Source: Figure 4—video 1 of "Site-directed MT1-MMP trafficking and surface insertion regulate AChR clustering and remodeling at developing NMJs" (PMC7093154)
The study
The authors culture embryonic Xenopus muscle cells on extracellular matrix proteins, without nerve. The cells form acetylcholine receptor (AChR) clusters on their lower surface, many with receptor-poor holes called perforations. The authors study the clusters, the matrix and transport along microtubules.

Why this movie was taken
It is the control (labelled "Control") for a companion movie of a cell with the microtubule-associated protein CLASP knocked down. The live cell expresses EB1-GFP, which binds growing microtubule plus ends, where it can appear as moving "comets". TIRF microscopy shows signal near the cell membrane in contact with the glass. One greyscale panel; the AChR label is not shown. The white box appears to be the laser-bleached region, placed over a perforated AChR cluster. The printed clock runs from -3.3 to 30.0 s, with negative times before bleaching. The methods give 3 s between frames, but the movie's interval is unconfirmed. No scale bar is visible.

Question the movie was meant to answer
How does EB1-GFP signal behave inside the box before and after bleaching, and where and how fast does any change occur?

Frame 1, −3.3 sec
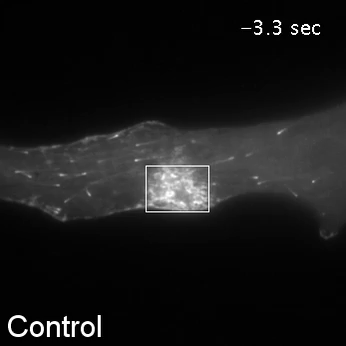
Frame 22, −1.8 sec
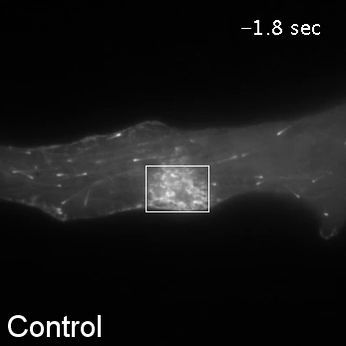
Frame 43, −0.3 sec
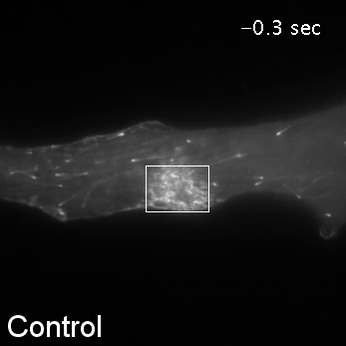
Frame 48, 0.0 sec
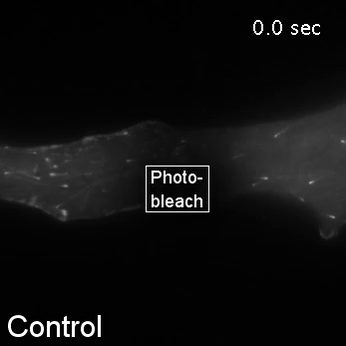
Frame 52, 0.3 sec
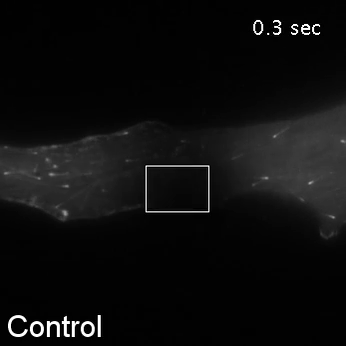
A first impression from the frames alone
EB1 occupies a lasting membrane-near framework that refills in place and does not behave like a field of comets. Frames: the mesh keeps its pattern before bleaching, goes dark at 0.3 s, and returns at scattered interior sites by about 1.8 s. The same main gap and strands are present at 30 s, with no comet seen entering. Known: EB1 at growing ends exchanges fast, and its comets move and vanish as growth stops. Inference: the cluster has EB1-binding sites that outlast both bound molecules and individual growth episodes. These could be captured lattices, persistently paused ends held in an EB1-binding state, or EB1 bound to cortical partners without a microtubule. The last option would make EB1 part of the cortical scaffold and not only a tip marker.

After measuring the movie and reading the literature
A fixed EB1 mesh refills in place
In both of the two bleached muscle cells available, a microtubule-tip protein under the receptor cluster returned to almost exactly the same fixed mesh within 30 seconds, but the movies do not show what holds it there.

The tests that would name the cause are missing: no soluble GFP, tubulin label, nocodazole or EB1 mutant was filmed. What follows separates what is seen from what is inferred.

Muscle cells grown without nerve build receptor clusters, and EB1-GFP collects under them. EB1 usually marks growing microtubule ends and travels with them. In both available cells (2 of 2; one control, one CLASP knockdown) the cluster signal is instead mainly a stationary mesh. In the control, pre-bleach and late images correlate at 0.93, against at most 0.40 when shifted by 4 px or more; in the knockdown at 0.985. Strands shift by a median 0.25 and 0.35 px. The same test on comet-bearing regions outside mostly gives 0.2-0.4, at most 0.70. The mesh was really erased: bright/dark contrast fell to 1.04 and regrew, which excludes receptor-dye leakage. Each record lasts about 33 s, so nothing longer is claimed.

The first reader missed one thing. A bright comet in the control starts at the edge of the main gap, crosses it between 16.5 and 24 s, waits about 3 s at the far strand and fades. Four of nine in-box tracks moved at least 4 px. Fluctuations of about 1 s ride on the mesh, and faint comets can hide in it. The signal is a fixed pattern plus some comets.

Several results weaken the scaffold reading. Bright and dark parts refill at the same rate. Cytoplasm around the box, bleached by the wide beam, refills in 2.8-5.0 s against 3.0 s. EB1 exchanges on tips in about 0.24 s in HeLa cells, so pool supply probably sets the pace. A soluble protein seen through uneven membrane-glass contact would behave alike. In the knockdown cell a region outside the cluster is also static. Endogenous EB1 is enriched at clusters but as puncta. Twofold enrichment favours binding sites (about 55%) over geometry (about 30%); lattice, paused ends and microtubule-free partners cannot be told apart.

I withdraw an earlier doubt about the paper's slow comet speeds: my tracker failed its positive control on known comets.

The paper displays the return in Fig 4F and concedes exchange, but does not measure whether the mesh is still; Fig 4 supplements and Fig 5 do not either. The nearest opened work is PMC4995097: lasting cortical patches with exchanging parts near focal adhesions. What remains new is a measured in-place return of EB1-GFP at receptor clusters in two cells: a new case of a known kind. Soluble GFP in the same TIRF field, and nocodazole before bleaching, would decide.

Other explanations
(1) TIRF geometry: soluble EB1-GFP looks brighter where membrane is nearer or cytoplasm thicker; about 30%. For: equal refill of bright and dark pixels and of neighbouring cytoplasm; static pattern also outside a cluster. Against: twofold enrichment; fixed-cell endogenous EB1 enrichment. Cannot be excluded without soluble GFP. 
(2) Crowd of short-lived or slow tips confined to fixed hot spots; about 13%. For: paper's tracks (Fig 4A), about 1 s fluctuations, one clear comet of 4 in-box movers, faint injected comets often missed. Against: no net drift of strands (0.25 px). 
(3) AChR-dye leakage, fixed camera pattern or unbleached remainder; under 2%: contrast drops to 1.04 at 0.3 s and then regrows. 
(4) Comets importing EB1 from the box edge: disfavoured in control, no edge-to-centre delay. In CLASP-MO there is a slight one (3.9 s at the edge, 4.5 s at centre; left 4.8 vs right 3.3 s).

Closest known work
Nearest opened: PMC4995097: CLASP/LL5beta/KIF21A/KANK1 cortical patches near focal adhesions 'can remain relatively stable for tens of minutes' while components exchange. Same: lasting cortical pattern with exchanging parts. Differs: not EB1 itself, HeLa cells, not AChR clusters. Left as new: EB1-GFP at AChR clusters measured to return in place, 2 cells, about 30 s. Also opened: PMC7093154 (source; shows the return, reads it as comet capture); PMC1971230 (muscle-cell ends captured at cortex, tubulin and EB3); PMC3649978 (EB1 docked on Theileria without microtubules via SxIP); PMC4791250 (EB1-GFP exchange on tips, half-life 0.24 s, HeLa). Not opened: PMC8430516 (drebrin, microtubules, AChR clusters).

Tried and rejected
WITHDRAWN: my suggestion that the paper's slow in-cluster speed may be tracking jitter. A time-shuffled box does give the same apparent step speed as the real order (0.351 vs 0.344 px/s control; 0.287 vs 0.278 MO, link radius 4), so my linker sees no ordered motion there. But the positive control failed: at 3 s steps the same linker gives net 0.06-0.18 px/s for outside comets known to move about 1.3 px/s (0.4 px per 0.3 s). It therefore cannot judge slow motion or the paper's TrackMate numbers. 
Slower mesh than cytoplasm as a sign of binding: not found. Early lag of mesh behind mean: small (0.18 vs 0.24 at 1.5 s), gone by 2.7 s in control; longer in MO (0.47 vs 0.54 at 4.5 s). CLASP effect: box half-time 4.2 s vs 3.0 s, one cell each, so no claim; one MO reference region ('above', barely bleached) could not be fitted usefully. More static in MO than control: one cell each, blurrier pattern, no claim. Recovery is incomplete (41% raw); far-left unbleached cell also ends at about half, so pool loss and imaging bleach explain most, and no immobile fraction is claimed. First script failed on import. Scale bar not transferred: movie and Fig 4F boxes differ in proportions.

